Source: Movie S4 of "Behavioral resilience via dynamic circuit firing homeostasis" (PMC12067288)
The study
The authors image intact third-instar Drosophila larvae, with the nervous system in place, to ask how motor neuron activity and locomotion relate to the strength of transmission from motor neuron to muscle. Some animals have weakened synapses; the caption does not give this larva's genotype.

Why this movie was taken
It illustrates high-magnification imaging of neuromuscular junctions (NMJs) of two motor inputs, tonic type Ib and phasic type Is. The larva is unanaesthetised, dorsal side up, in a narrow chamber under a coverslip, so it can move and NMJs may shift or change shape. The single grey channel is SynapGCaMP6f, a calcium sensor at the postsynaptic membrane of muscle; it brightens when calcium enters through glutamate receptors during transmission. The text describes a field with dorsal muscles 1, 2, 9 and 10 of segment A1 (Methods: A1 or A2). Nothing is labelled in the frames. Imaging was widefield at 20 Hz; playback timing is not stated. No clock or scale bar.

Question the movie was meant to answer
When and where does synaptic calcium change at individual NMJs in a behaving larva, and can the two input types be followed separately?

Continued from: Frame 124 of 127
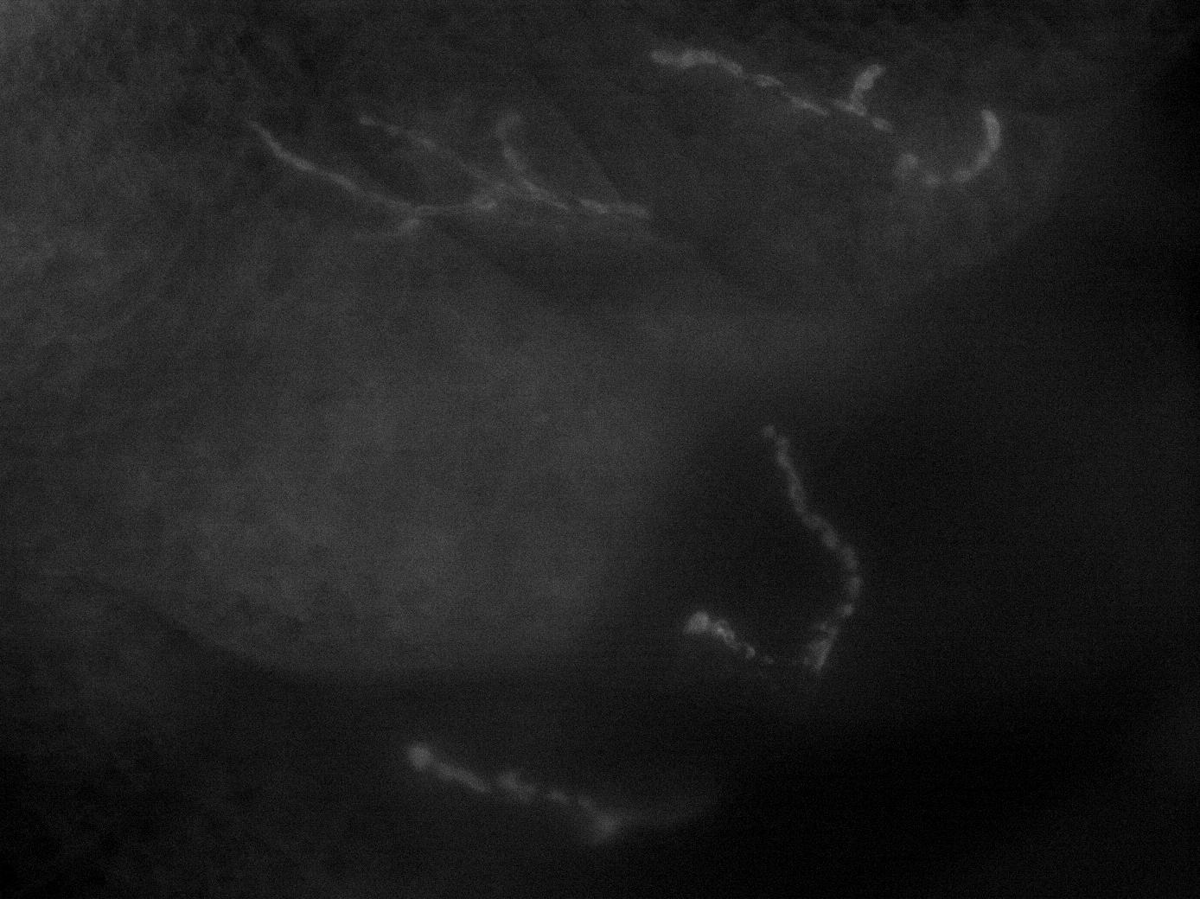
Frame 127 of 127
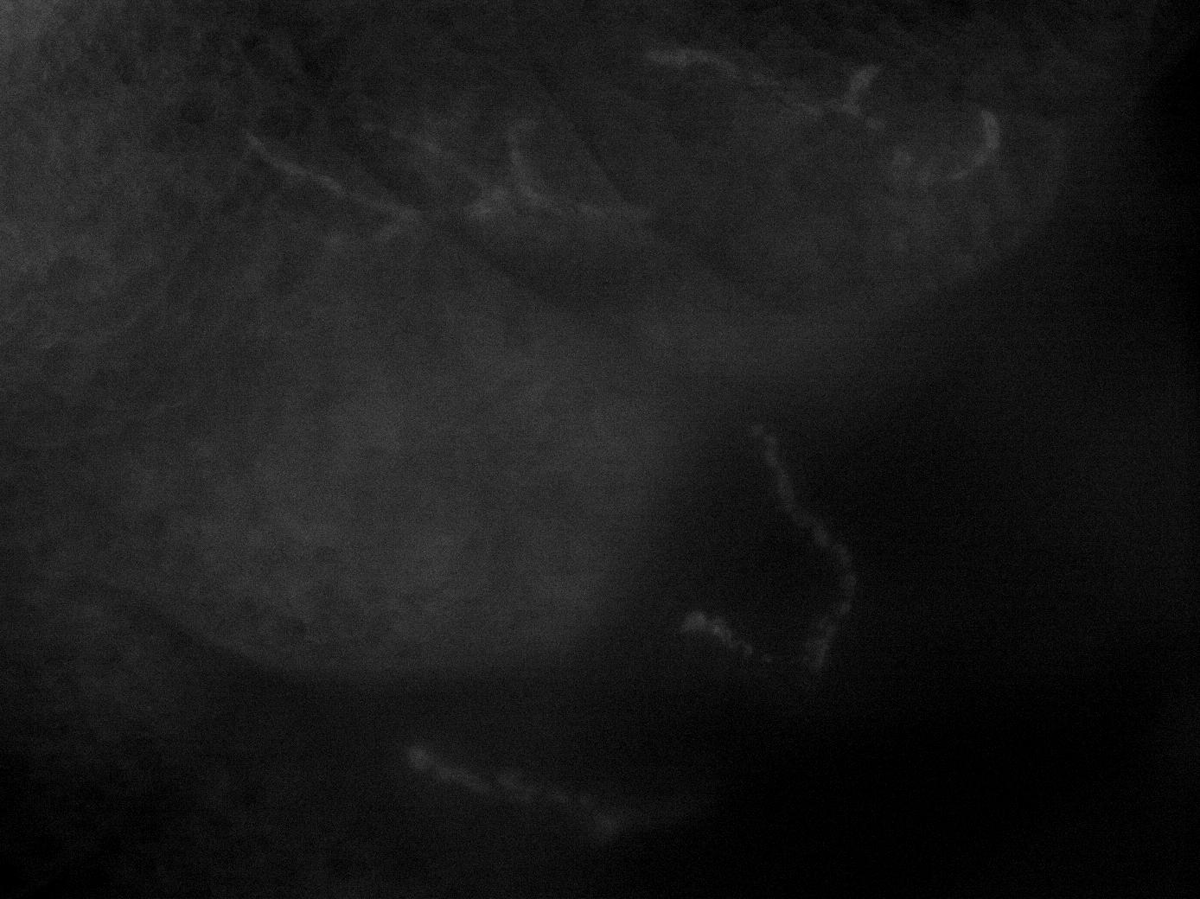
Tonic transmission has now largely ended, and the muscle under the curved chain has almost stopped lengthening. All the large-bouton arbors keep dimming with no rebound, as expected if the Ib axons are silent or nearly so and the muscle is clearing residual calcium from its postsynaptic membrane. The partner and the chain's base stay faintly beaded, and the gap between them widens by only 1 to 2% while they fade, so movement or defocus is unlikely to explain their loss. The fine arbor still seems to extend by a few percent, and blur probably deepens its decline as its muscle tilts or shifts.

The diffuse glow over the chain's muscle also keeps falling, by roughly a quarter to nearly a half, whereas haze farther away drops by only a tenth or so. A fading local source, such as fibre-wide calcium, fits this better than general light loss.

The chain's fibre has probably come close to a new passive balance with its neighbours, cuticle and coverslip, at about its starting length. The presumed Is boutons do not return, so in this last bout Is input faded first and Ib signals outlasted it. That separates the inputs by timing as well as form, although their identities remain inferred and lingering sensor signal prevents dating the last Ib spikes.

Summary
Larval motor neurons drive muscle by releasing glutamate. Calcium entering through muscle receptors brightens SynapGCaMP6f, so each arbor reports transmission received. Times are frame numbers, because playback timing is not stated.

The junctions began near rest (frame 1), then activated at different times, some in brief pulses (4–17). Nearly all overlapped in sustained drive by 27–44, as the muscle under the curved chain shortened modestly, by about 13% between tip and corner (27–44). Presumed Is boutons flashed once at four places (53–57). The fine arbor then fell off (by 60) and the upper and lowest arbors faded almost to rest (67–77) as that muscle stretched again. Several large-bouton inputs resumed by 83. Presumed Is boutons flashed in three episodes (84–95), and the upper arbor rejoined at 99. With both drives sustained, muscles shortened more clearly (99–112), by about a fifth under the chain, then held (116). Presumed Is signals faded first (117–121), Ib signals collapsed by 124, and the muscles lengthened. By 127 the junctions had returned nearly to their starting dimness. Active force probably caused much of the shortening, but neighbouring pull and tilt also contributed.

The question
The movie answers this partly. It shows clearly that synaptic calcium changes at individual junctions in a moving larva: arbors switch on and off separately (4–17, 60, 83, 99), often with little movement, so motion or focus cannot explain most changes. Two input classes can be followed separately where they lie apart. Dim, small boutons beside the partner, beneath the fine arbor, near the lowest arbor and beside the upper arbor's hook flash together (53–54, 84–95), and most can be seen to fade before the large boutons at the end (117–121). One dorsal Is neuron is known to supply muscles 1, 2, 9 and 10, each of which has its own Ib neuron (PMC6994239), so the pattern fits well. Calling these Is and Ib remains an inference from form and timing. Separation is poor at the upper arbor's hook once that arbor is active (from 99), and defocus limits the fine arbor's readout. Spike timing and genotype effects cannot be read.

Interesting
1. Large-bouton inputs are not recruited as one pool. The upper arbor goes nearly silent between bouts while the chain stays partly active (75–98), then rejoins. Motor circuits may set drive muscle by muscle. I am fairly confident of the difference, less of its cause. Presynaptic calcium imaging alongside SynapGCaMP6f over many bouts would separate firing from release.

2. The partner's end boutons are repeatedly brightest (44, 95, 116). They may release more, hold more receptors or sensor, or simply lie in better focus. They reach the camera's limit at the height of drive, so the size of their lead there is unknown. Confidence is moderate for the pattern, low for its cause. Quantal imaging, followed by receptor and active-zone staining of the same boutons, would test this.

3. The muscle beneath the chain brightens diffusely during drive (44, 95, 107) and is dark or nearly so at rest (1, 127). This glow starts to fall from about 113, before the large-bouton junctions do, so it is not simply their scattered light. In the study's lower-magnification crawling movie, whole muscle fields brighten in the same way, sharply bounded by segment. This suggests fibre-wide calcium linked to contraction, though out-of-focus light could contribute. Confidence is moderate. A cytosolic calcium sensor with a calcium-insensitive reference, imaged confocally, would distinguish them.

